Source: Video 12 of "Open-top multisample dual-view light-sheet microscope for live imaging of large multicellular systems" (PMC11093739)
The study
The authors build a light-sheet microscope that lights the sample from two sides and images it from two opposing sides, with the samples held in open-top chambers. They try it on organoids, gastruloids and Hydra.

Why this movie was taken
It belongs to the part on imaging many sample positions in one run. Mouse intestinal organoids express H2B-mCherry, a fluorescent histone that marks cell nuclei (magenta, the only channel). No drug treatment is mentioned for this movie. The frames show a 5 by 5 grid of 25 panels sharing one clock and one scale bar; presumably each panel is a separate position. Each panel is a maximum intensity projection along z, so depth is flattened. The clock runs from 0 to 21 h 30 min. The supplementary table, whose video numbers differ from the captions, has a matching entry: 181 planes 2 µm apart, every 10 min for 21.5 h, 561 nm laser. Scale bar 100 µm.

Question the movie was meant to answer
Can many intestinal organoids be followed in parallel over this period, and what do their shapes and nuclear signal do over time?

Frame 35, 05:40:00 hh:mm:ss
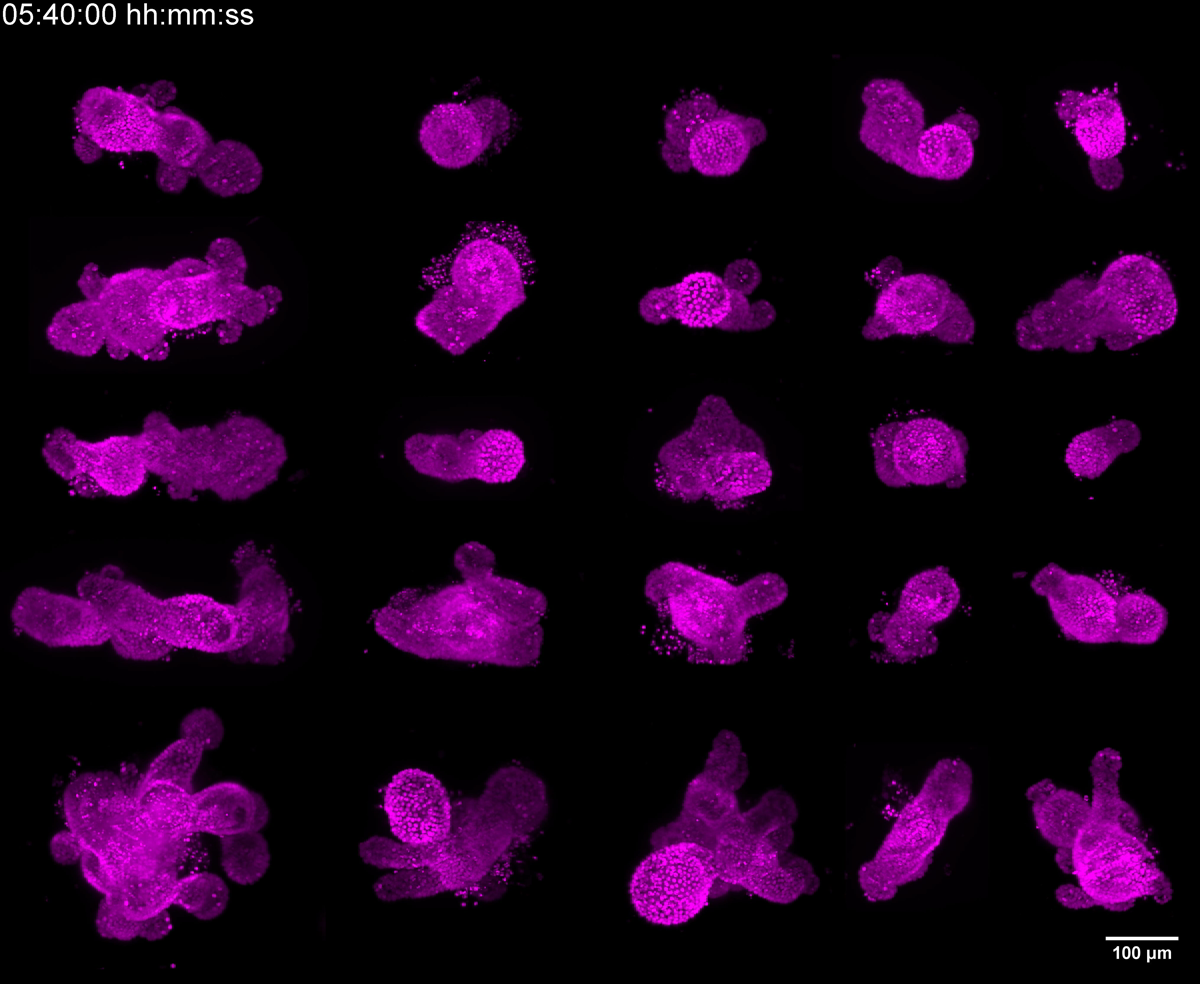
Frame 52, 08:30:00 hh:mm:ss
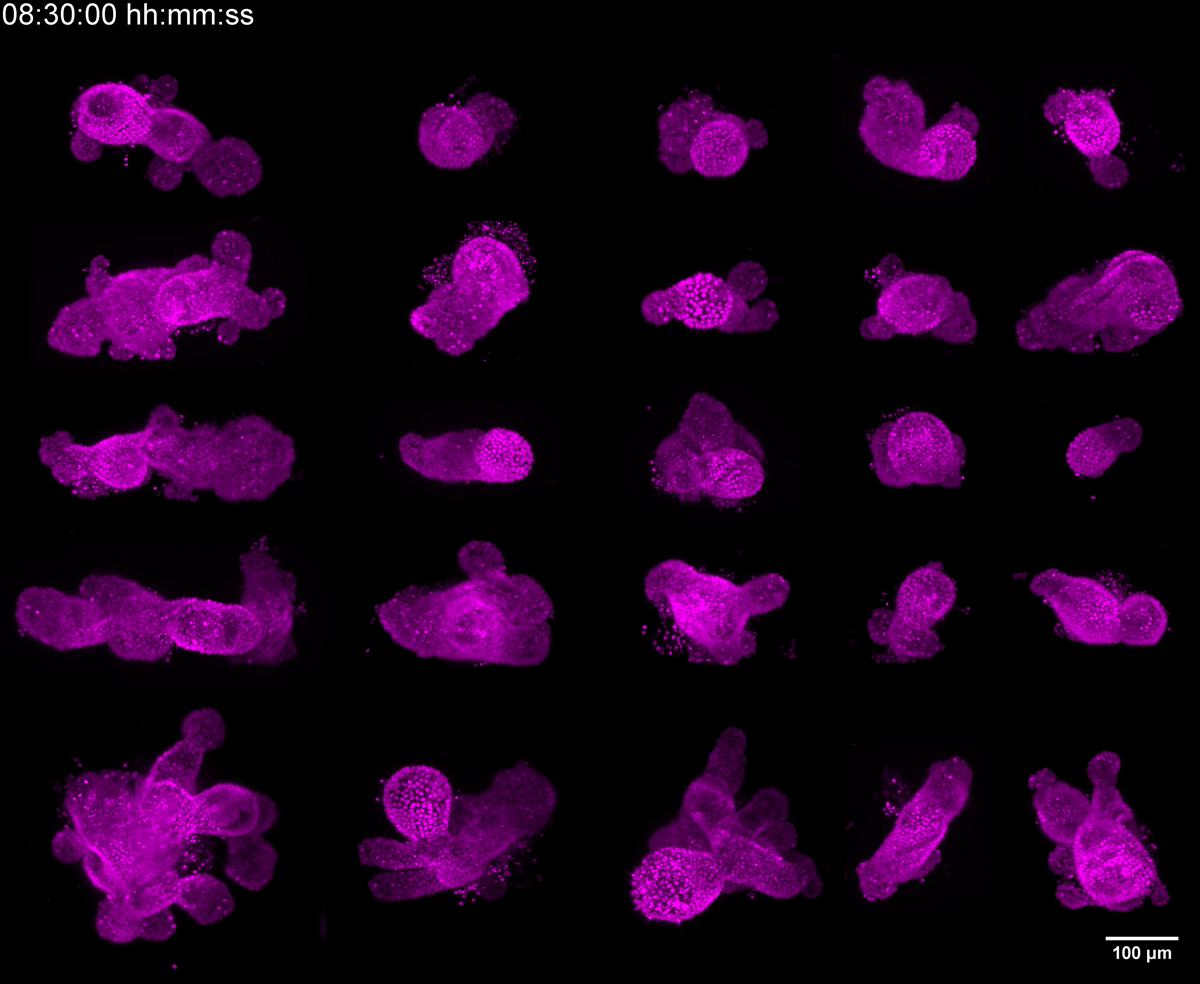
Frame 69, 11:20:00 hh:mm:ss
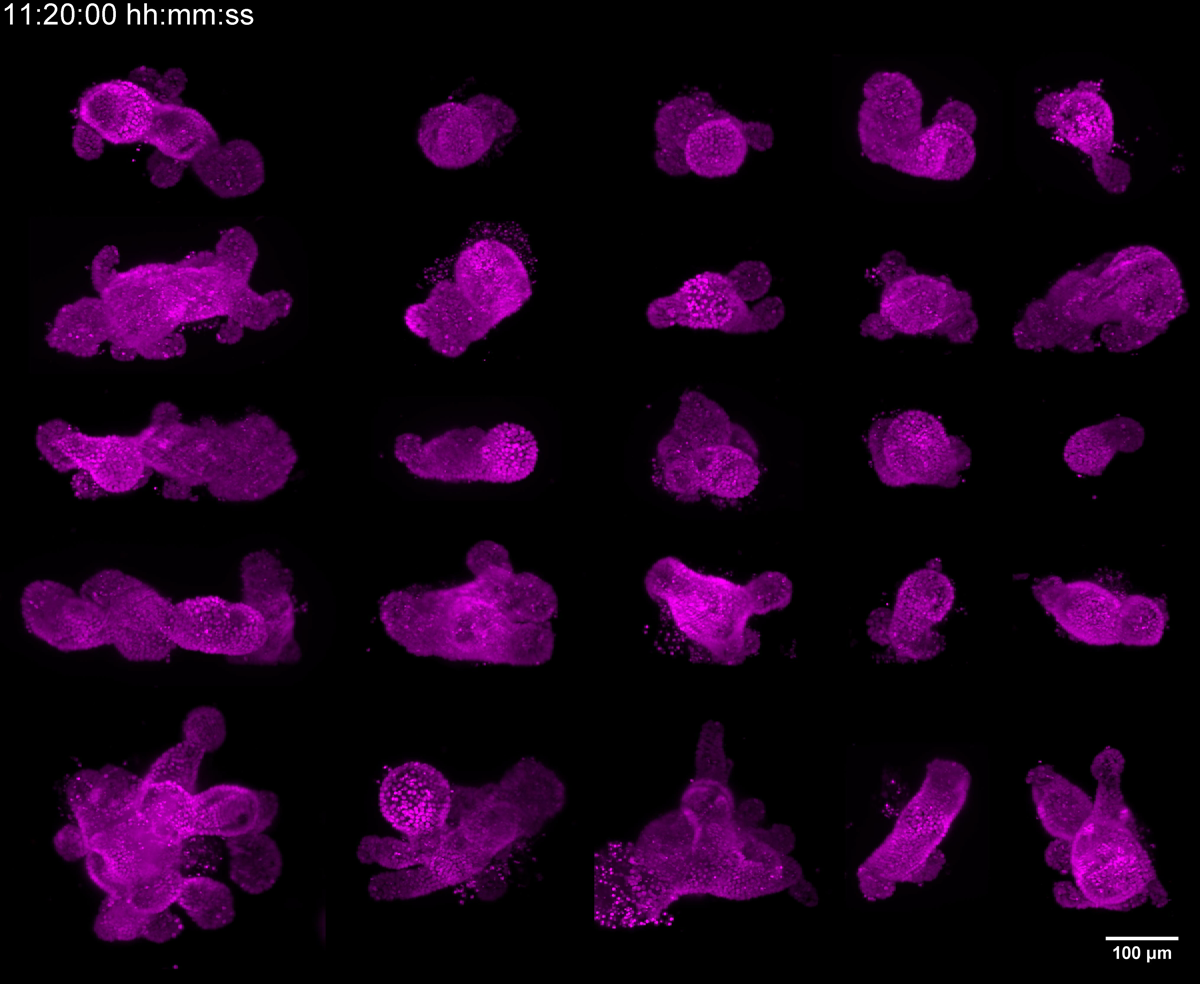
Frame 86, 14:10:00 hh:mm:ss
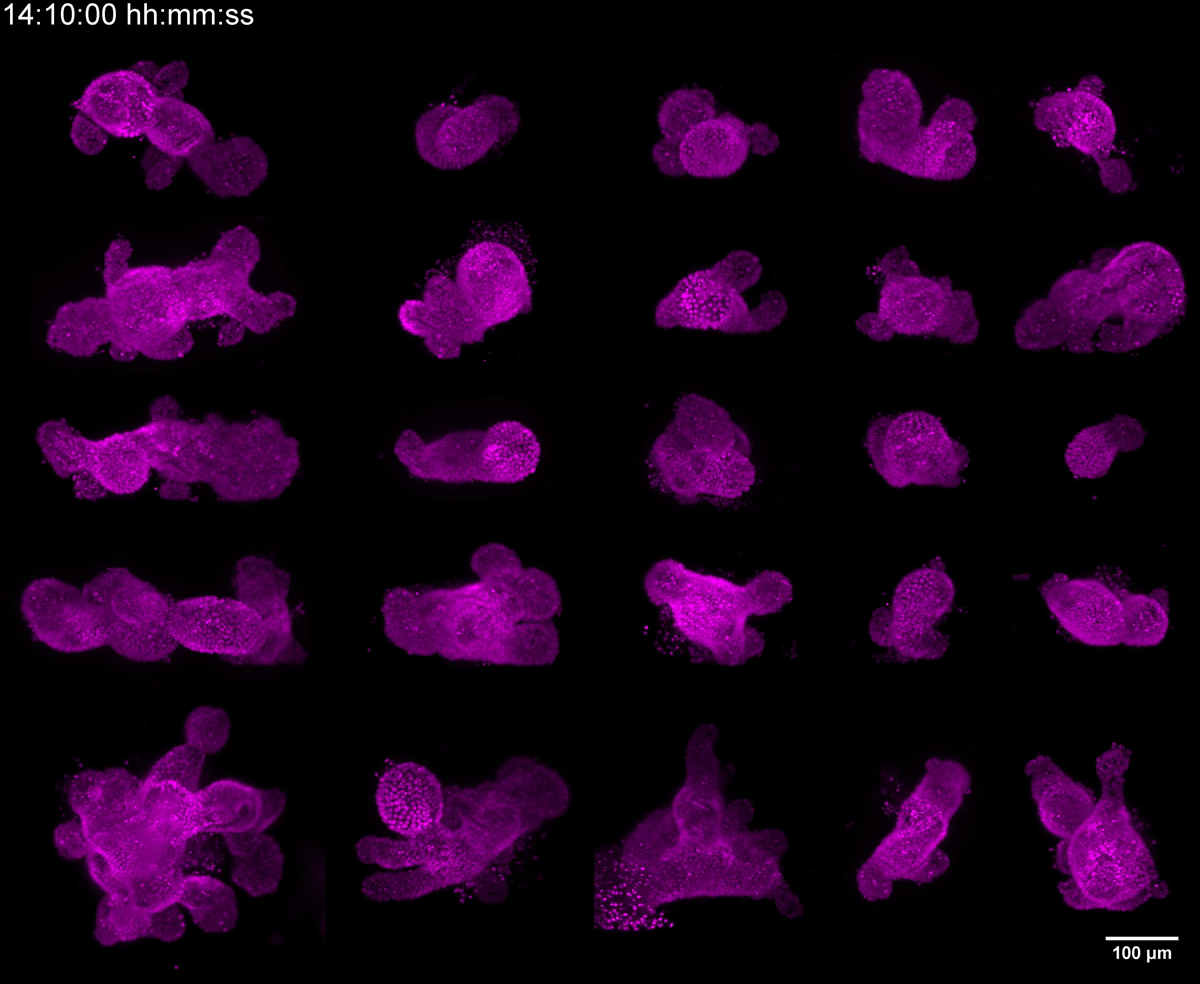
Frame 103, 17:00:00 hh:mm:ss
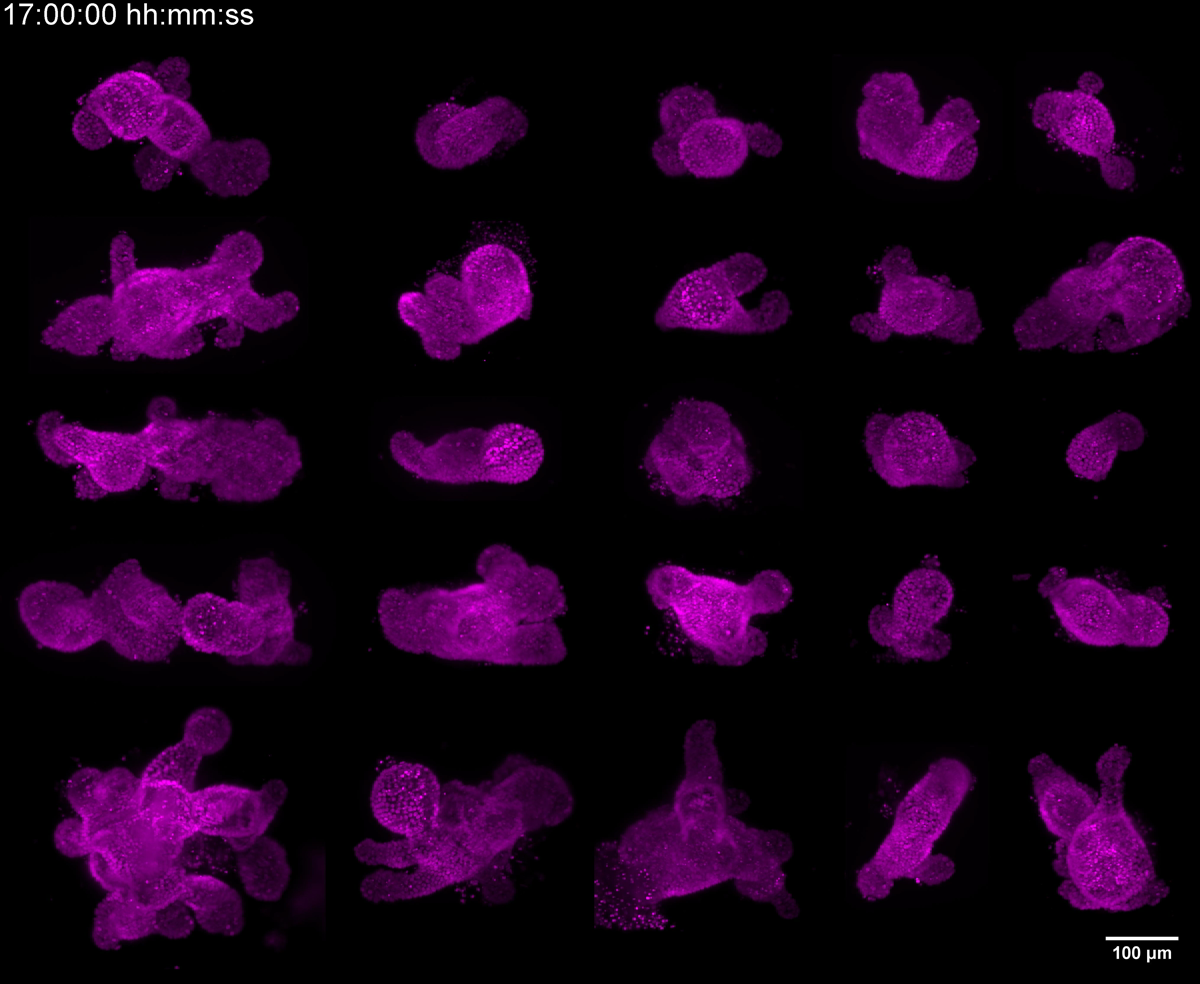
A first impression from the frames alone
One dome changes shape about every two hours for some fifteen hours. The dome repeatedly goes from nearly round to a narrower oval and back. My notes fitted diameters between about 93 and 105 µm, with narrow states near 05:40, 08:00, 10:00, 12:00, 13:50, 15:50, 18:10 and 20:20. Lumen swelling and collapse is known in organoids and cysts, but regular cycles without rupture or loss of the layer are less expected. Inference: fluid filling and leaking, or periodic actomyosin contraction of a presumed villus-like wall. Rocking on the narrow neck remains a strong rival, because the dome also shifts sideways and its ellipse area does not follow the rhythm.

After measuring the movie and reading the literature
A gut organoid dome turns one way
In one of 25 mouse gut organoids filmed, the nuclei of a round dome sat still for about five hours and then moved steadily one way round it, while the dome's outline narrowed about every two hours; whether it makes full turns, and why, is untested.

The width rhythm is real, in one dome of one of 25 organoids. It is better read as a turning body than as breathing, but complete turns are not proven and the cause is untested.

I traced the dome's edge in every frame. Its width dips about every two hours from 05:20 to 20:00, near the times the first reader listed. The spectral peak is 2.03 h, rarely matched by noise of the same memory (p=0.0035). The traced area follows it; the ellipse area does not.

The long axis does not alternate between two states. It mostly turns counter-clockwise, half a turn per 2.06 h, while the dome's centre circles the same way in 4.06 h. An elongated body repeats its outline twice per turn, so one turn per about 4.1 h would explain both. The first five hours show no such direction.

The nuclei give the direct test. In frames 1-29 they show no net motion. In frames 60-123 those at the centre move up and right by 7-10 µm per 10 min, while a body patch and a bud patch stay still. Fitted to a turning sphere, 84 of 87 signed frame pairs after frame 40 turn one way, against 12 and 10 before frame 30; without choosing an axis the count is 81 to 5. Debris outside the dome does not travel with it.

Several measurements do not fit neatly. Clear windows give 3.9-6.3 h per turn, others 8.7-13 h, and a smooth path gives 2.4 turns where the shape predicts about 3.6. Two-frame displacements were not recovered at the centre. The pattern's return after a turn was not decisive. The density pattern's direction is weak over the whole span. Underestimated nuclear speed is plausible, because nuclei shift by about their own spacing between frames, but a shape wave outrunning the tissue remains open.

Rocking is unlikely because motion is one-way. Filling and leaking is unlikely as the main cause because width and height do not rise together. Volume needs the original stacks.

The neighbouring organoid's dome shows strong nuclear flow before it bursts, but neither it nor a third dome shows the shape rhythm. Two other movies gave no clear repeat.

The parts of the paper I searched do not report it. Rotation is known in chicken intestinal organoids (PMC6514079) and epithelial spheroids (PMC10039078). What is left as new is a single example of one dome turning while its organoid stays still.

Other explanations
(1) Rocking on the neck (reader's rival). For: centroid shifts. Against: 84 of 87 signed pairs one-way; outline axis precesses. ~5%.
(2) Fluid filling and leaking. For: projected area oscillates at 1.98 h. Against: width and height weakly anti-correlated (-0.35), where swelling predicts they rise together; long axis turns. A turning triaxial body also changes its projected area. True volume untested. ~7% as main cause.
(3) Contraction or shape wave travelling round the wall while the tissue flows more slowly. For: the estimated nuclear turning (6.1 h on a smooth path) is slower than the shape (4.1 h), nuclear density varies locally, fit not rigid. Against: same direction, and nuclear speed is probably underestimated because shifts near nuclear spacing alias. ~17%.
(4) Stage drift, scaling, tracing artefact. Against: still body and bud patches, onset at frames 30-40, periodicity above AR(1) noise. ~1%; temperature and stage records not available.

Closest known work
PMC6514079 (opened), nearest: rotation of most non-migrating chicken embryo intestinal organoids in Matrigel by time-lapse; it cites rotating human gastric spheroids (Sebrell 2018, not opened). Same: gut epithelium rotating in Matrigel. Differs: chicken, whole organoids; no axis, period or outline rhythm in the passages read.
PMC10039078 (opened): epithelial spheroids rotate persistently and carry a single-wavelength velocity wave at about rotation speed. Same: rotating closed epithelium with a travelling pattern. Differs: free spheroids, velocity not shape, 3D tracks; intestinal organoids only named as possible cases.
PMC9943890 (abstract only): rotation in flat T84 colonies.
PMC9388485 (opened): light-sheet mouse intestinal organoids; 'rotate' appears in found passages for sample handling and registration only.
Left as new: one dome of a budded mouse organoid starting to turn while body and buds stay still, with a two-hour outline rhythm; n=1.

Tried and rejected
Dense optical flow: one-way motion, but can lock on to wrong neighbours, and its accumulated dilation (ln area -3.4) is physically impossible for a dome of constant size; only a hint. Single-pair block matching: only 15% of patches passed. Two-frame-lag ensemble correlation: no consistent doubled displacement at the dome centre. Rigid rotation over long windows: 8.7-13 h per turn. Pattern recurrence: not decisive; even the non-rotating early dome loses its pattern by about lag 13. Shape rhythm in two other domes: not found. Checks ended in script errors (13 after saving its fits).

